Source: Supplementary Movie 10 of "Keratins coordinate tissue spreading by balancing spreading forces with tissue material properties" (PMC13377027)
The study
The authors film the enveloping cell layer (EVL), a thin surface epithelium that spreads over the yolk cell of living zebrafish embryos, and test what keratin filaments do in it, using genetic knock-down, micropipette aspiration, laser wounding and a vertex model.

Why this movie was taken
It belongs to the EVL wound assay, in which a UV laser line ablates about 3-5 neighbouring cells in mid-gastrulation embryos (given as 6 or 7 hours post fertilisation). No keratin knock-down is mentioned for this movie. The two panels appear to show the same field: left, Utrophin-mCherry (orange), which marks actin, including apical cell junctions; right, Keratin18-GFP (green), which marks keratin filaments. The methods describe spinning-disk z-stacks, generally every 30 s; the printed clock runs from 00:00 to 18:00 (apparently min:s) over 55 frames, or about 20 s per frame. Scale bar length is not given. Whether the first frame is before or just after ablation is not stated.

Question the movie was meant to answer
Does keratin in EVL cells change after a laser wound, and if so, when and in which cells?

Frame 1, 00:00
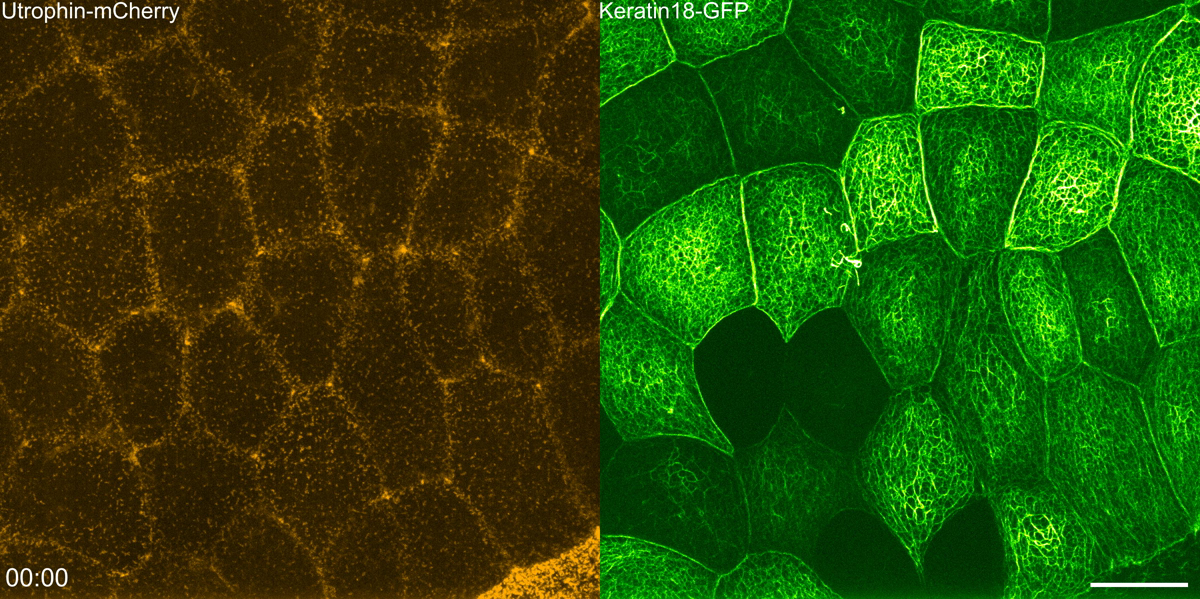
The enveloping layer (EVL) is a one-cell-thick epithelium that is pulled over the yolk cell during epiboly, so its cells must stretch while staying sealed to one another. In epithelia generally, cortical actin with myosin generates tension through adherens junctions, while keratin filaments, anchored at desmosomes, form a more extensible network that resists large strains. Laser ablation will abruptly remove a few cells, changing the load on their neighbours and triggering repair. The question is whether those neighbours then rebuild their keratin, and how that timing relates to actin.

For now the sheet looks intact and is probably unwounded. Utrophin marks F-actin along continuous polygonal borders, strongest at many vertices, and in small apical puncta, with no gap or contractile ring. The keratin-empty cells are not holes, because actin still outlines them and the border between the central pair is unbroken; they most likely lack the Keratin18-GFP reporter, which need not mean they lack keratin. Labelled cells carry a fine mesh across the cell body that meets filaments lining their borders. Network brightness varies sharply between neighbours, probably through mosaic reporter expression, so any wound response must be judged within each cell over time. A few thick, curled keratin bundles near one junction are already present, so they cannot be counted as a later response.

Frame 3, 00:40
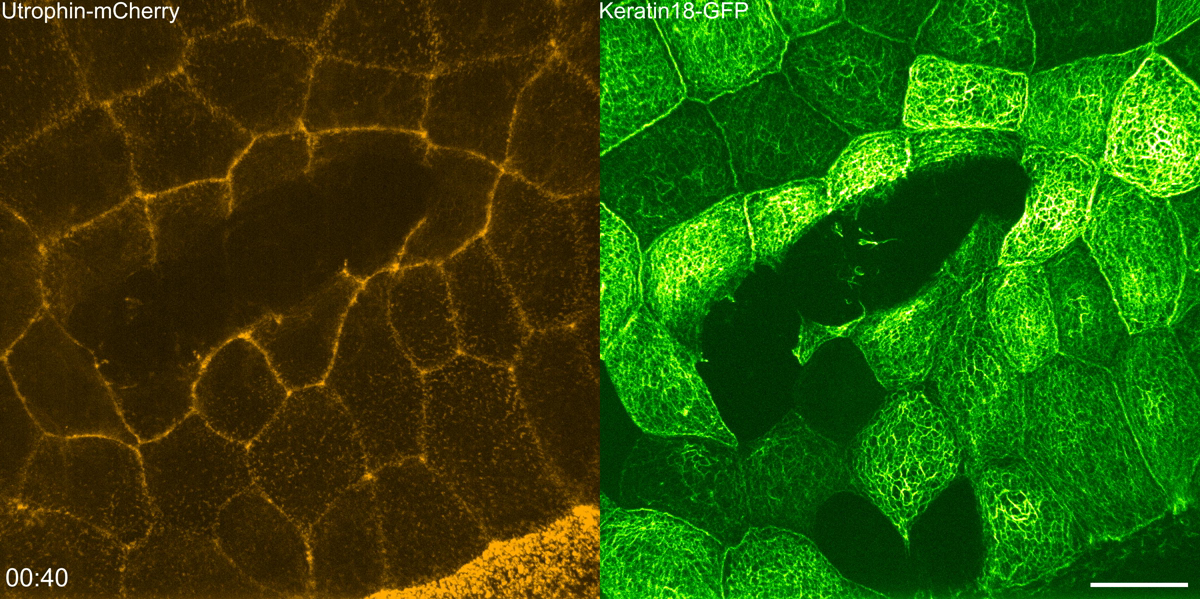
The EVL has been cut, which confirms that the first frame was unwounded. The laser severed a row of cells, including the left reporter-negative one, while the right one keeps a continuous actin outline. The surrounding sheet first recoils slightly outward, as expected of an epithelium under tension. By 00:40 it is moving back toward the wound and several neighbours look smaller, too soon for crawling or division and probably reflecting rapid actomyosin contraction, perhaps triggered by calcium.

Meanwhile the cut cells' remnants shrink back, widening the gap between them. Utrophin sharpens along their outer junctions with intact neighbours rather than along the torn edge, suggesting that the actin response starts at surviving junctions, though a focus shift may contribute.

Keratin meshes look denser in the remnants, and one remnant's filaments now run parallel to the wound. Such a fast change is more likely compaction than new keratin synthesis. The curled bundles lying in the gap probably derive from those present before the cut.

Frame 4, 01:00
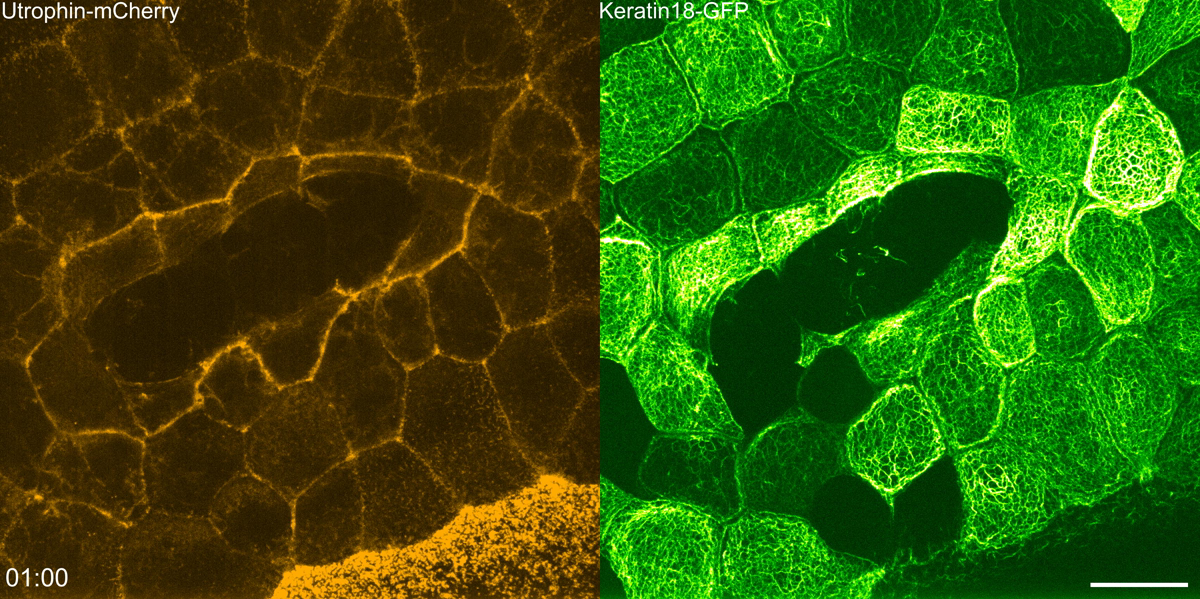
The surrounding EVL is now contracting as a sheet rather than only at the torn edge. Neighbours several rows out are smaller and rounder, and the actin-rich yolk margin has been drawn toward the wound, opposite to epiboly. Utrophin thickens along the surviving junctions around the wounded row, while apical actin puncta thin out in many nearby cells but persist near the margin. Actin is probably being redistributed from the apical surface to junctions, though a focus shift could contribute.

Closure of the gap lags behind. Its torn edge has smoothed, but intact neighbours advance faster than the edge does, squeezing the remnants into narrower strips with brighter keratin.

Keratin is also changing in uncut cells: several that shrank now have thick, bright filaments along their borders, and paired filament rims stand out between neighbours. Compaction explains part of this, but the selective rim brightening suggests that existing filaments are also gathering peripherally. Twenty seconds leaves little time for new keratin synthesis.

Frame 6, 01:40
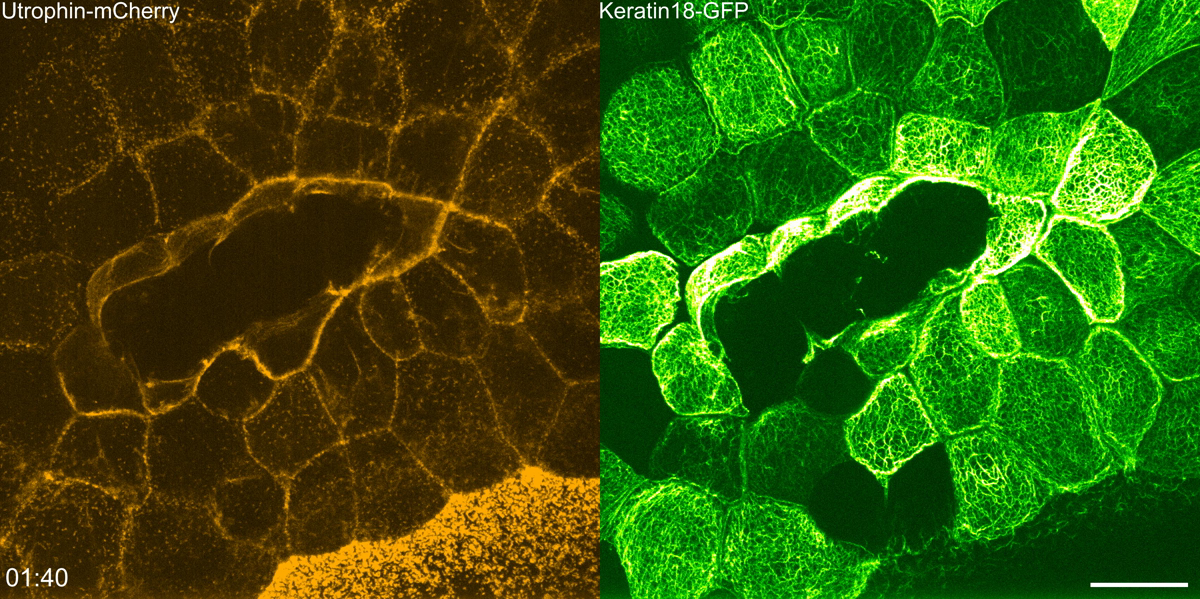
The intact EVL keeps drawing in around the wound, but the gap itself closes only slightly, because neighbours gain ground mainly by crushing the cut cells' remnants. The remnants above the gap are now narrow, intensely keratin-bright strips, and the one below has almost collapsed into a frayed band. Utrophin stays continuous along the surviving junctions around them, which probably act as the contractile boundary, a role the torn edge does not yet show. The yolk margin stops advancing by about 01:20, so the sheet-wide pull is reaching its limit.

Uncut neighbours have lost roughly a third to nearly half of their area since before the cut, and their keratin signal has risen by no more than that shrinkage would give, so compaction alone can explain the brightening. Beside the right end, keratin rims thicken further while the mesh inside persists, so filaments are concentrating peripherally without the network dismantling. Dark seams also open between the keratin networks of some left-hand cells, perhaps as contracting cells round up; this does not show broken adhesion.

Actin puncta are again widespread in outer rows, while junctions there look fainter and dotted, so the earlier apical-to-junction shift was transient at most, or partly focus.

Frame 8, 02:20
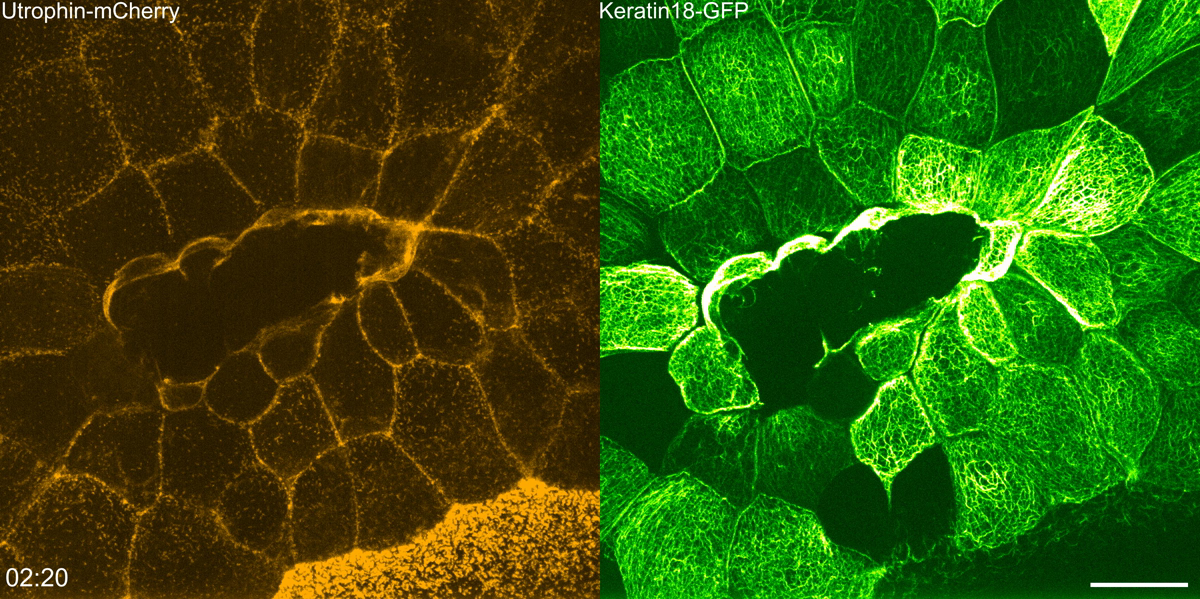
The EVL is shifting from sheet-wide contraction to stretching toward the wound. On the side away from the yolk margin, cells that had rounded up become larger and more angular as the wound border advances. The opposite side stops advancing and the yolk margin begins to back away, so the early contraction is already easing there. The dark seams between the upper cells' keratin networks narrow to thin shared borders, supporting reversible rounding rather than broken adhesion.

Keratin in several of these cells becomes a finer mesh, and in some nearest the wound its filaments run toward the gap, probably because pulling aligns the existing network. Some outlying rims thin as cells spread, so part of the earlier rim thickening was probably reversible compaction; a thick rim persists beside the wound's right end.

The remnants collapse into scalloped, keratin-dense strips; the one along the upper right thins almost to a line, while the one at the right end crumples into a compact body. Utrophin stays concentrated along this upper border but fades at the lower left, so the wound still lacks a uniform actin ring. Tension there may come from uneven border contraction.

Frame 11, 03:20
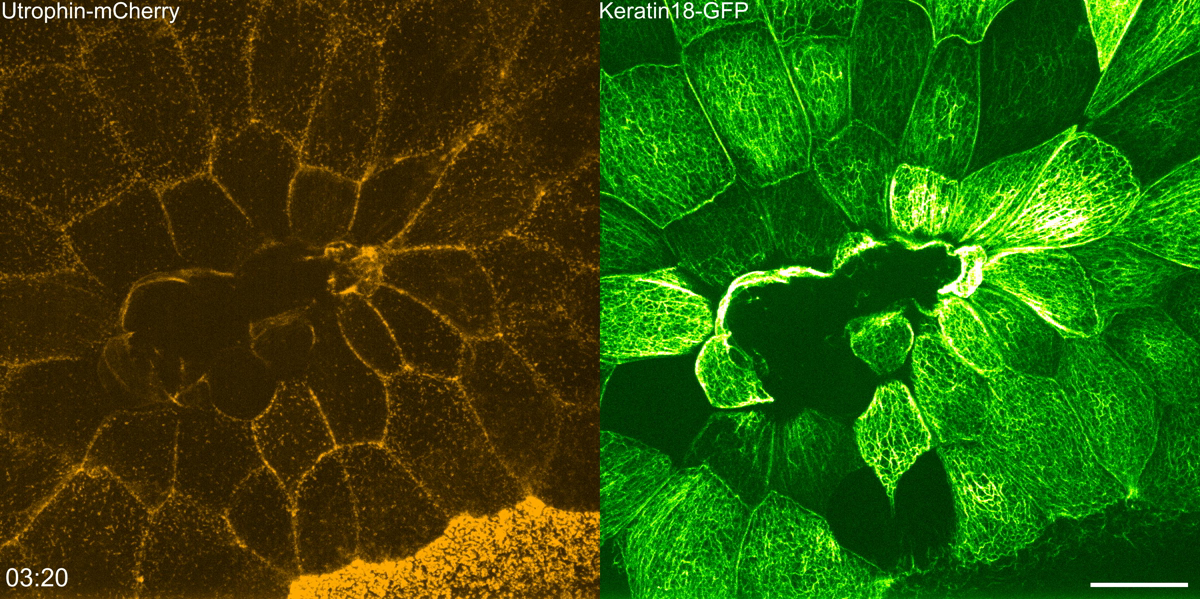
The EVL is now pulling toward the wound's right end, while a few cells along its lower border lose their hold on the sheet. Intact neighbours on the upper side lengthen as the border advances, and the right half of the gap narrows. The keratin-dense remnant at that end crumples into a compact body with Utrophin gathered in and around it, most likely the cut cell's own cortex rounding up. Utrophin fades along much of the upper border, and so does keratin at some wound-facing ends, so these may be dipping out of focus; the lack of a visible ring here does not show that none exists.

Below the gap, a keratin-labelled cell rounds up and separates from its right-hand neighbour, as Utrophin fades around it and an adjacent reporter-negative cell. The labelled cell, which the laser grazed, is probably detaching; the dimming around both could also be focal.

In the bright cells above the right end, keratin mesh and the thick rim give way to filaments fanning toward the wound, strengthening the case for tension-driven alignment of existing keratin. The thick rim beside that end is now thinning too. The yolk margin backs away further, consistent with the early contraction easing.

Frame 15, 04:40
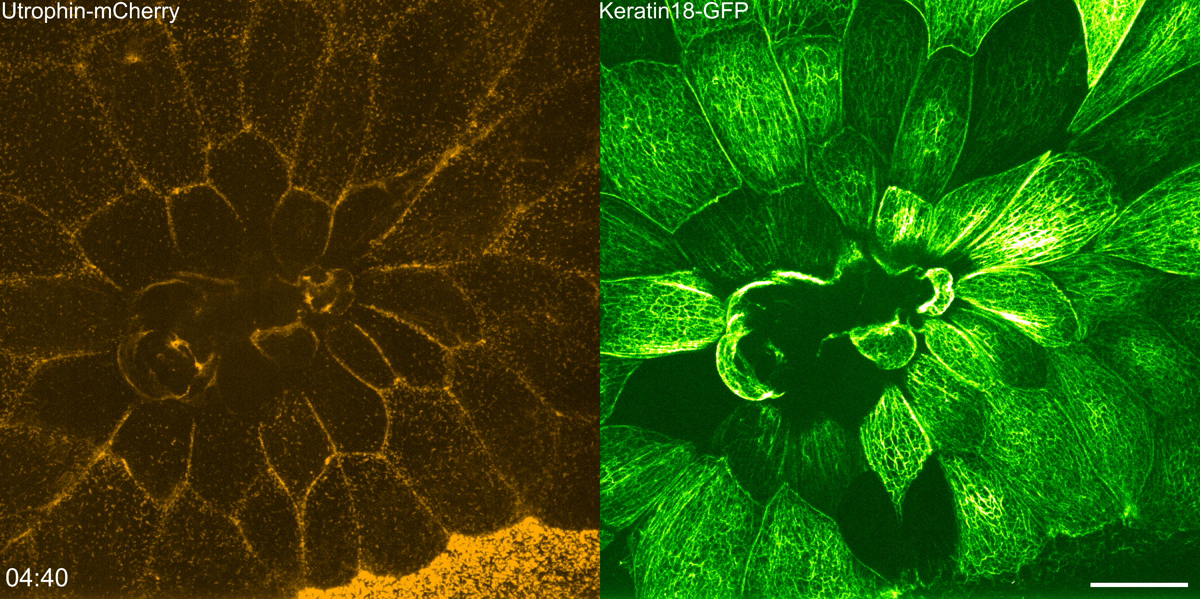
The damaged cells are now separating from the EVL while intact neighbours keep stretching toward the wound. At its right end, the keratin-dense remnant shrinks and a dark space opens between it and the fanned networks beside it; Utrophin now traces its rounded outline, as expected of a cut cell balling up. The labelled cell at the lower left curls into a crescent around strong actin, so it too is probably failing.

Intact cells take on a petal-like arrangement. Their keratin stays aligned toward the wound without a clear gain in brightness, which still favours stretching of existing filaments. Both markers fade together at many wound-facing ends, and the surviving reporter-negative cell loses its outline at the same time, so this whole zone has probably dipped below the imaged depth rather than dissolved. Cell fronts may be thinning or passing beneath the remnants, and the true closing edge is hard to see.

The visible gap narrows only modestly, and no complete actin ring can be seen, though one could lie out of view. The yolk margin retreats further as early contraction relaxes.

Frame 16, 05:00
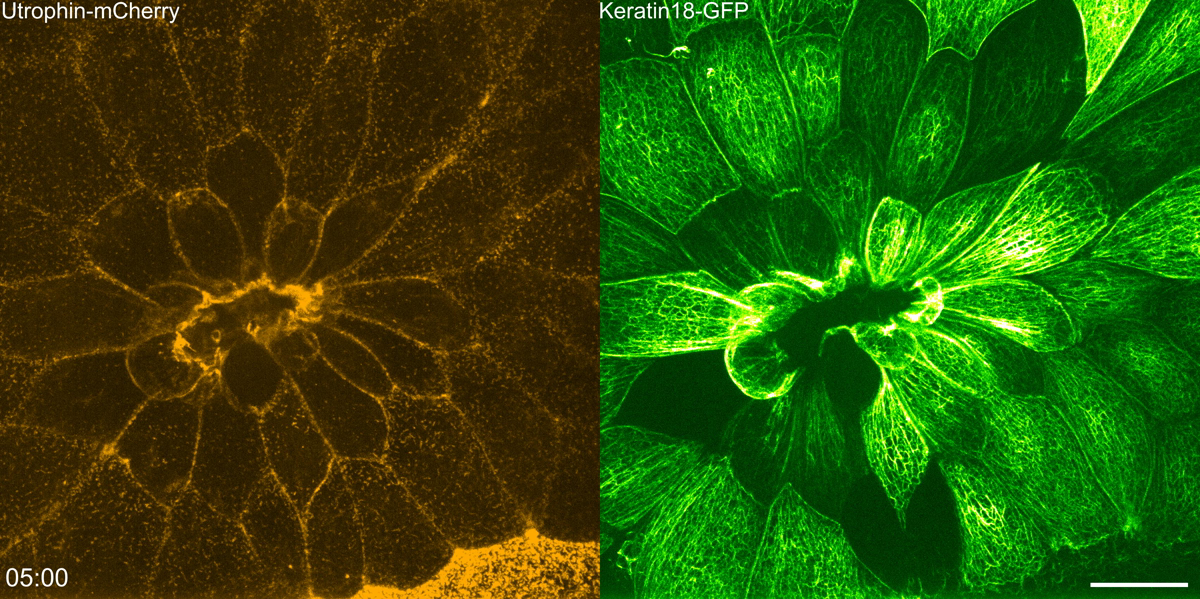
The EVL's wound margin now carries a nearly continuous, thick and uneven Utrophin-rich rim around a slit-like gap, the first clear sign of an actin ring that could draw the hole shut. Twenty seconds is short for building it all: keratin networks and junctions at the wound-facing ends reappear at the same moment, so a deeper focus probably uncovered a rim that had been forming below view. Its start time, and how much the gap really narrowed in this interval, are therefore uncertain.

The reporter-negative cell below the gap is sharply outlined and unlabelled by damage, so it has stayed in or near the sheet. Neighbours' filaments overlap the rounded remnants in projection, supporting the idea that intact cell fronts lie at a different depth from them.

Keratin in the petal-like neighbours can now be followed almost to the rim, with filaments converging on it but ending there, as expected if actin tension pulls on the existing network. Brighter tips may partly reflect focus, so keratin gain is not yet shown.

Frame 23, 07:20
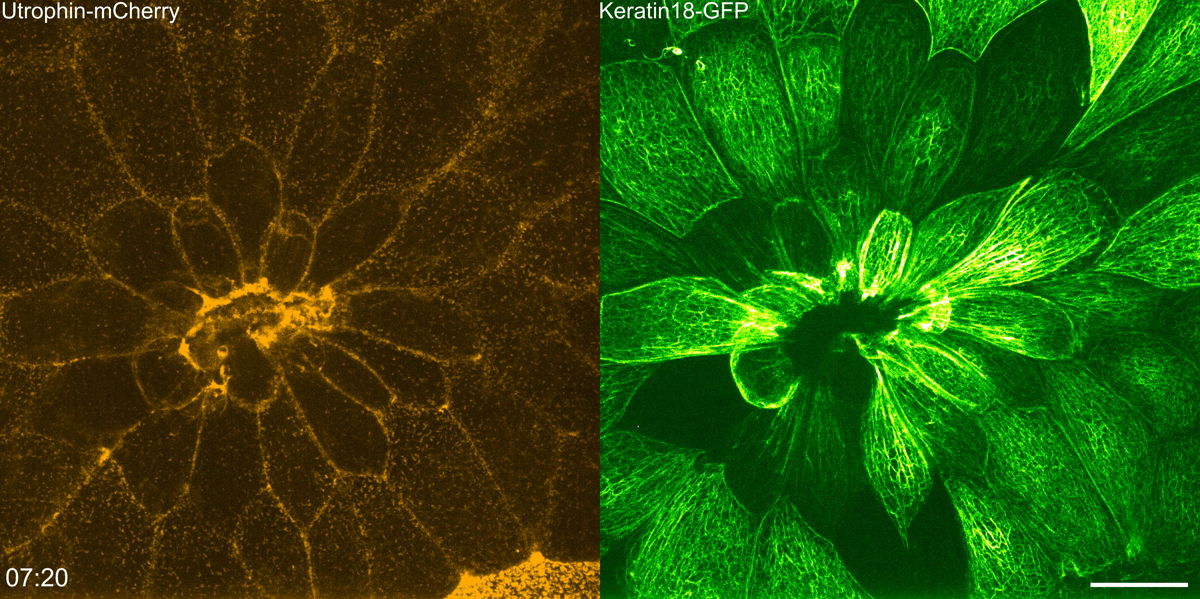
The EVL is now in a slower phase in which the intact cells' fronts begin to move past the actin rim instead of being drawn in by its shortening. The Utrophin-rich rim keeps its length; toward the right it becomes a broad, ragged band, while a looser loop remains around the remnants at the left. From about 07:00 a weaker Utrophin edge separates from the upper strand and moves into the gap just ahead of the upper cells' keratin, which now bristles slightly beyond the strand. This looks more like protrusion of cell fronts than a purse string; in other epithelia protrusions and broken actin cables can work together to seal a site (PMC7810754).

Neighbours' filaments increasingly cross the rounded remnants and the reporter-negative cell, suggesting that the living sheet is sealing at a different level.

Keratin in the left neighbour gathers toward its wound-facing end without getting brighter overall, and side filaments thicken in the small upper cell. Convergence of existing filaments is enough to explain this. The yolk margin has returned to about where it stood before the cut, so the early contraction has been undone.

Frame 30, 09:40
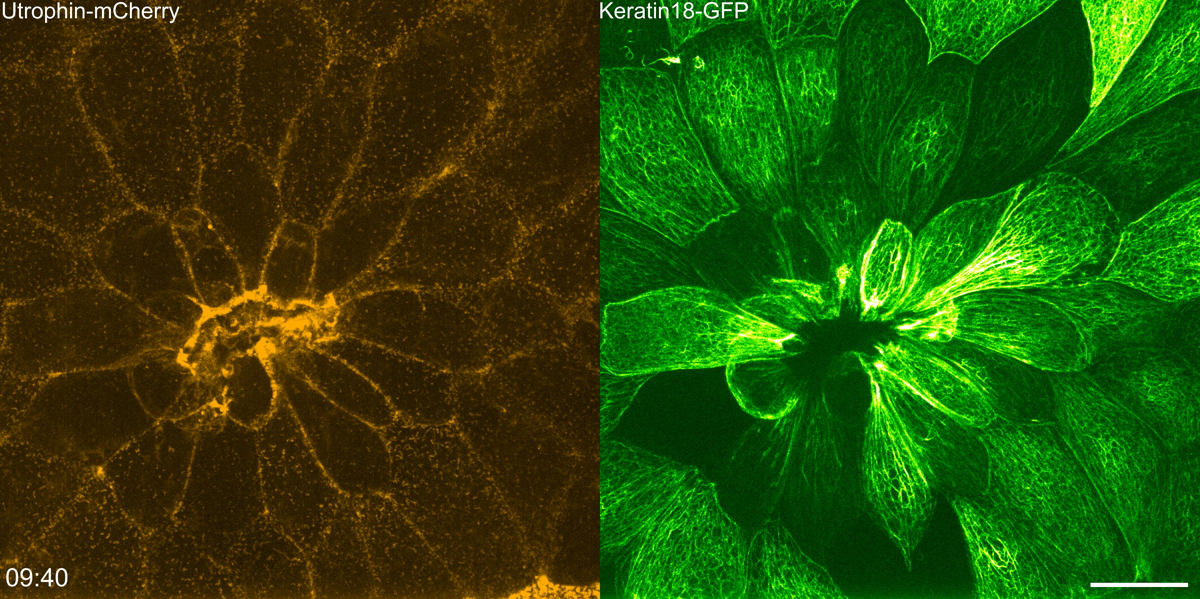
The EVL wound is being stretched and closed at once: upper cell fronts advance into the slit while the sheet below moves away with epiboly, so the middle of the slit hardly narrows. The Utrophin-rich rim does not shorten but lengthens slightly, and its upper and lower sides move apart. The upper cells' keratin fronts, led by a thin Utrophin edge, now lie clearly beyond the upper strand, by nearly a fifth of the scale bar. The strand is therefore no longer the closing edge there and may be an older rim left behind, perhaps at another depth. The rounded remnants persist at its ends.

The yolk margin passes its original position and moves almost out of view, so epiboly, or drift with it, has taken over from simple relaxation. The petal-like keratin cell below lengthens between margin and wound, probably pulled both ways.

Keratin gathers into thicker bundles at wound-facing ends: the left neighbour's filaments join at its tip, and cables to the right and below draw together. The whole-cell signal does not rise in these cells, while outer rows dim slightly and keep their fine mesh. This supports local bundling of existing filaments rather than added keratin.

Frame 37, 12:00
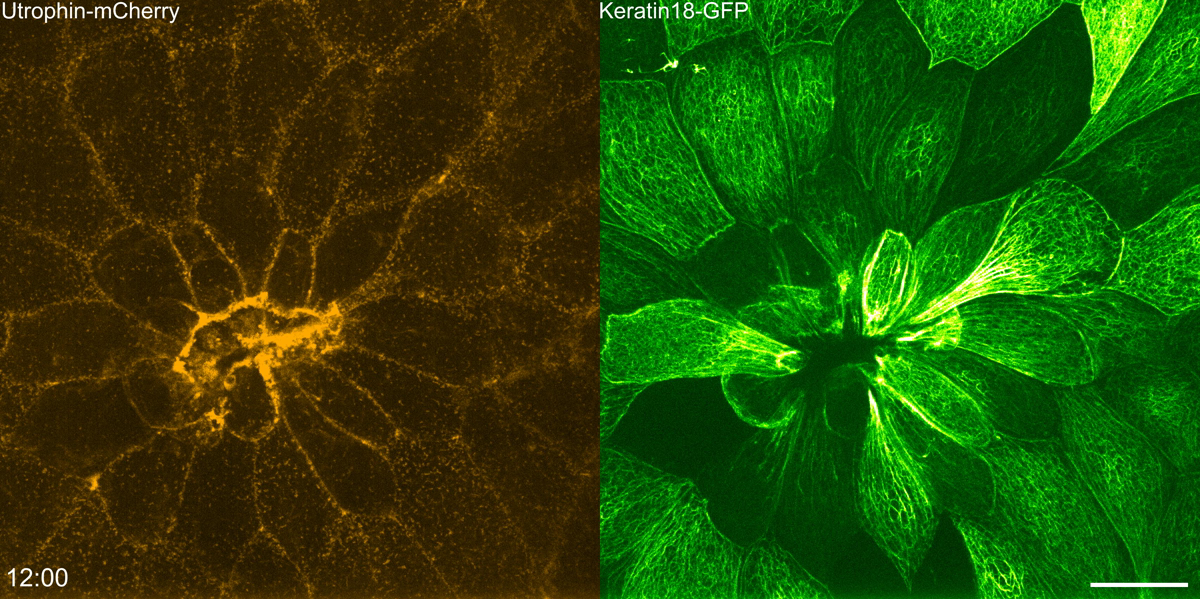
The EVL's upper fronts keep crossing the gap, and over its right half their keratin nearly meets that of the cells below along one dense, Utrophin-rich band. The upper Utrophin strand lies behind these fronts as a separate line, so the band marks where fronts converge rather than two sides of a ring pressed together. At the left the strand still arches around remnants and a wider keratin-free space. The whole rim lengthens slightly, so a shortening purse string is not what closes the wound here. Protrusion and pulling by the fronts fit better, although myosin is not labelled. The yolk margin leaves the field as the sheet shifts in the epiboly direction.

Keratin in the bordering cells continues to bundle. In the petal-like cell below, two strands at the wound-facing end merge into one bright spike, while its far end keeps an open mesh. Cables in the fan-shaped cell draw together. In the left neighbour, bright keratin narrows to the tip as the rest evens out, which favours redistribution along lines of tension over new synthesis. Outer rows keep their mesh and dim slightly, and keratin in the lower-left crescent remnant fades, so bundling remains local to the cells closing the wound.

